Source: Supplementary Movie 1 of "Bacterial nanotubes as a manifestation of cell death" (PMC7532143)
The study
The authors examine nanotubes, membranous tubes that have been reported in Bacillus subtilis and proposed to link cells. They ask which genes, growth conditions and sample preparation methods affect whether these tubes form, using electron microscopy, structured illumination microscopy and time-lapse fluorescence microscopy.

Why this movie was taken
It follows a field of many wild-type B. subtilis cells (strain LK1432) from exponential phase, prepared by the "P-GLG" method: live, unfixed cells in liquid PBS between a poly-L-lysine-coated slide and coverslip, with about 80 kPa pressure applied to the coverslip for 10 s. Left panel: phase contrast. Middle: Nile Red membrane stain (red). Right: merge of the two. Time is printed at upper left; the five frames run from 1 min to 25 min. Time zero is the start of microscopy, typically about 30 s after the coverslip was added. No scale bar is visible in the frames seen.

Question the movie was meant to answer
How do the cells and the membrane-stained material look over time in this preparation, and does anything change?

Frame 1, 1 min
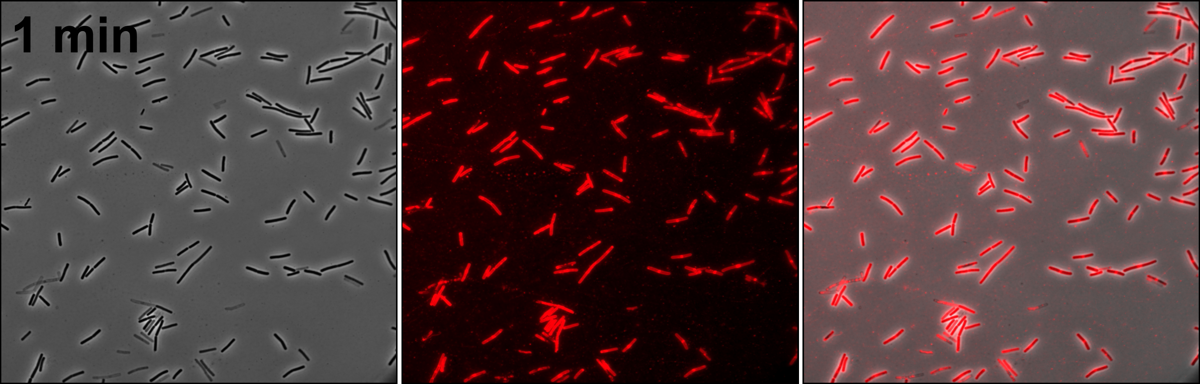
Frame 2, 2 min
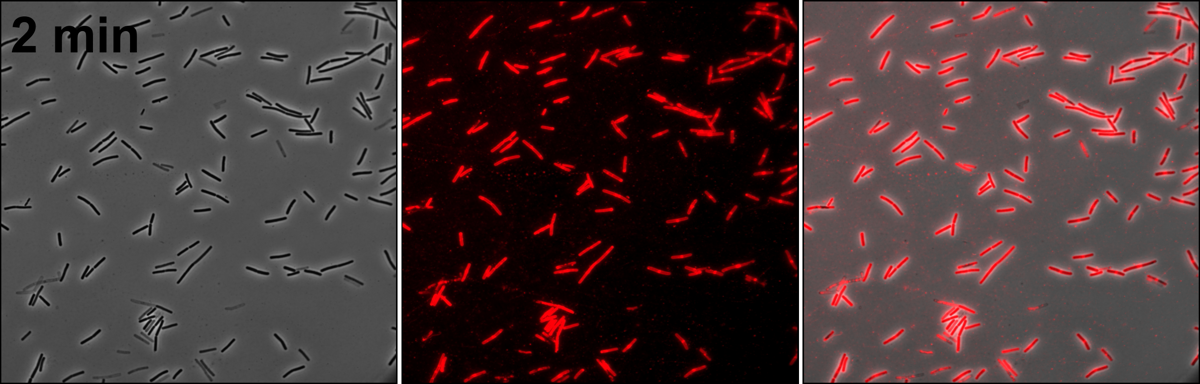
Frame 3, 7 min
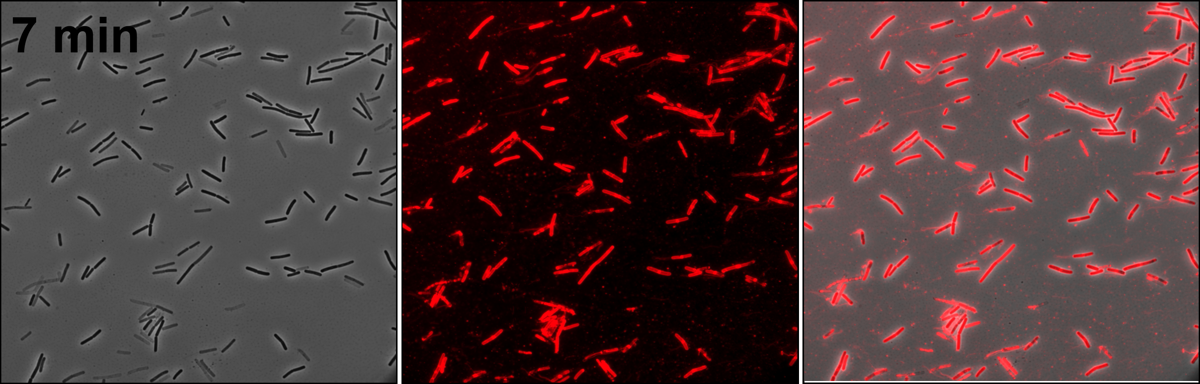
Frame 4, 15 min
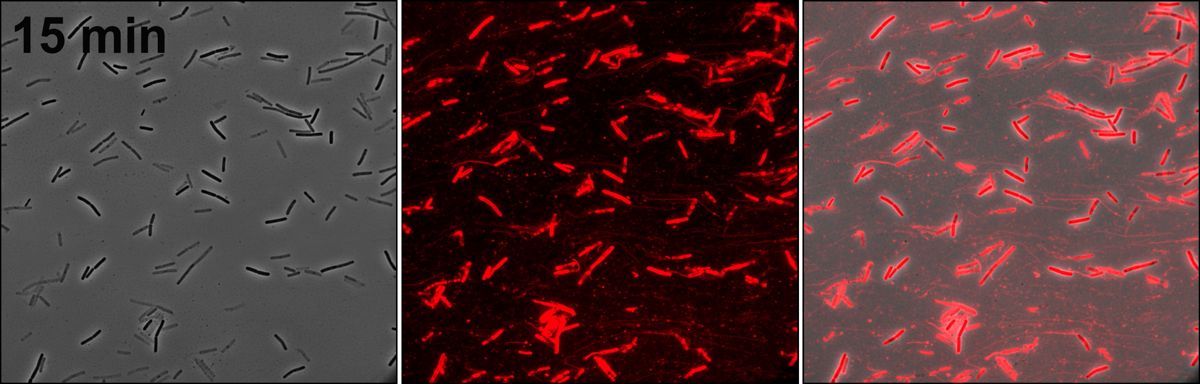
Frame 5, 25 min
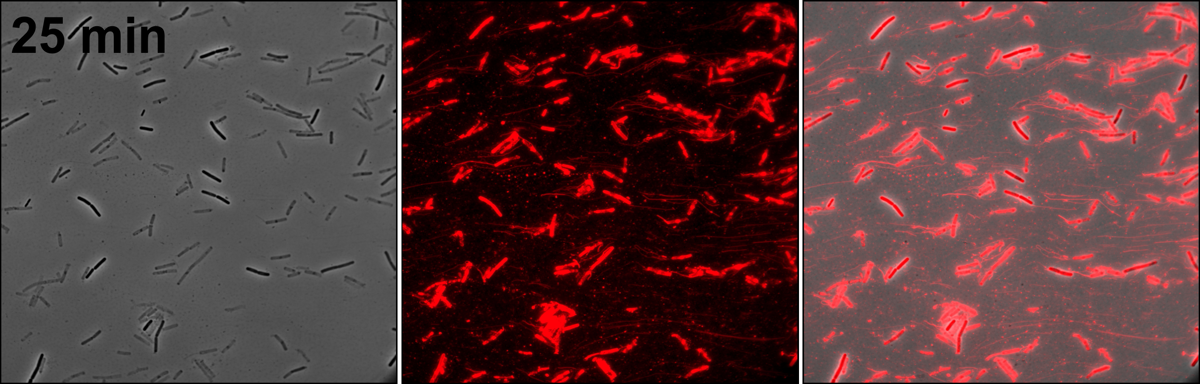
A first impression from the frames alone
Membrane leaves as filaments while the rod still keeps most of its dense cytoplasm. Seen: several rods carry long Nile Red filaments while still mostly phase-dark, and some fade only in a later frame. Established: the B. subtilis membrane can exit only where the wall is open, and a wide rupture should empty the cell quickly. Inference: the first breach is small, or the extruded membrane partly seals it, so the cell enters a leaky intermediate state lasting minutes. That would make the filament an early sign of failure, and it could be mistaken for an organelle of a healthy-looking cell. The 5 to 10 min gaps hide the order in many cells.

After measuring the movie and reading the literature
Bacteria sprout membrane threads before emptying out
Some squashed Bacillus cells push out membrane threads while still mostly dark and full, but in the 3 thread events checked with a dead-cell dye the dye was already inside or entered in the same 10-20 s, and the source paper already shows and plots this order.

When B. subtilis is squeezed under a coverslip, many rods turn from phase-dark to grey ghosts while Nile Red threads accumulate. Can a thread leave a rod before the rod has emptied? In some rods, yes, but Movie 1 alone supports few cases and cannot order the events. It has no dead-cell dye, and no movie measures voltage, cytoplasmic protein or recovery.

Of 16 Movie 1 rods flagged at 7 min, only 5 clearly own a thread; 4 lie beside threads from elsewhere and 7 are ambiguous. Adding three more clear owners, 5 of 8 rods were at least 75% dark when the thread was first clear, and 3 were already partly faded. All 8 faded further, but so did most of the field. My automatic score was positive at 70% of empty sites by 15 min, and its link to later fading did not survive a change of threshold, so I use no population count from it.

Movie 2 adds SYTOX every 10 s. In 3 filament events, the filament preceded SYTOX in 0, appeared in the same or next sample in 2, and came at least 70 s later in 1. Phase density at onset was 0.89-0.97, 0.79-0.86 and 0.64 of intact rods, and half-loss came afterwards in 3 of 3. The third event had already lost a third of its phase. Two SYTOX-negative rods stayed dark, with no filament seen. In Movie 3 one rod went from 0.68 at filament appearance to 0.30 thirteen minutes later.

So a filament can precede most phase loss, as the reader saw. It is not shown to precede permeability: these cells already admit SYTOX. Order within 10 s and relative to depolarisation is open. That extruded membrane seals the hole is unsupported: rods dying without an obvious filament took 60, 110, over 140 and over 150 s to half-loss, against 50, 70, 70 and at least 110 s with one. A small breach or variable damage is enough (inference).

The source paper already has this. It states that filaments form within seconds of SYTOX entry, shows a dark, SYTOX-positive, filament-bearing rod and plots the kinetics for 12 wild-type cells, annotates the same three Movie 2 events, finds no filaments on SYTOX-negative cells and warns of captured fragments. Endolysin-induced B. subtilis shows a similar sequence with vesicles. What remains is the plug idea, without evidence here.

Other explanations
1. Extruded membrane partly seals the breach and slows emptying. For: one slow rod in Movie 3 (13 min). Against: time from SYTOX onset to half phase in Movie 2 was 50, 70 and 70 s for the filament-bearing right pair and lower-left rod, at least 110 s for (c); rods that died without an obvious filament took 60, 110, >140 and >150 s. Filament-bearers are not slower as a group; tiny sample, missed filaments possible. About 5%.
2. Small breach or variable damage alone sets the slow leak. Consistent with everything, not tested. About 65%.
3. Threads on dark rods come from neighbours or are captured fragments. Seen directly for some Movie 1 rods, shown in Supplementary Fig. 15, and random empty sites score positive 70% of the time at 15 min. Explains many Movie 1 associations but not the 3 Movie 2 events or the Movie 3 rod.
4. Focus or brightness drift. Contributes (all rods dip at 7 min in Movie 1), but normalisation to dark rods removes it as the main cause. 3%.
5. Filament as an organelle of a healthy cell. Against: 3 of 3 Movie 2 events are on SYTOX-positive cells; the source found none on SYTOX-negative cells (Fig. 2c). 3%.

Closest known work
Nearest: PMC7532143 (source, opened): same strain, preparation and order, with SYTOX at 10 s; nothing observational is left as new. Only the plug idea and the voltage order are absent from the passages read, and neither is shown here.
PMC5589764 (passages opened): endolysin opens wall holes in B. subtilis, membrane protrudes from initially structurally intact cells, most vesicle-making cells are SYTOX-stained or ghosts, early-stage cells have normal cytoplasm. Differs: round vesicles, phage enzyme rather than pressure.
PMC3565739 (passages opened): theory of membrane protrusion through Gram-positive wall holes above 15-24 nm, then lysis; no filaments.
PMC7176660 (not opened, abstract opening only): LytBC helps nanotube extrusion, treated as physiological.

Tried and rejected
Ridge score as filament detector: random empty sites positive 16% (7 min) and 70% (15 min) against rods 27% and 81%. Its apparent prediction of fading (12/19 vs 17/62, p=0.0065) disappears at other thresholds (p=0.09, 1, 1). The score missed the 2-min threads, which were seen by eye. One Movie 2 rod (y69 x259) passes the SYTOX threshold at 0 s, but its signal only declines and its phase stays at 1.0; treated as bleed from bright neighbours and excluded (inference). Sealing test: no sign of slower leakage. Peer review file unreadable. Six searches found no report of filament plugging, within open PubMed Central titles and abstracts.

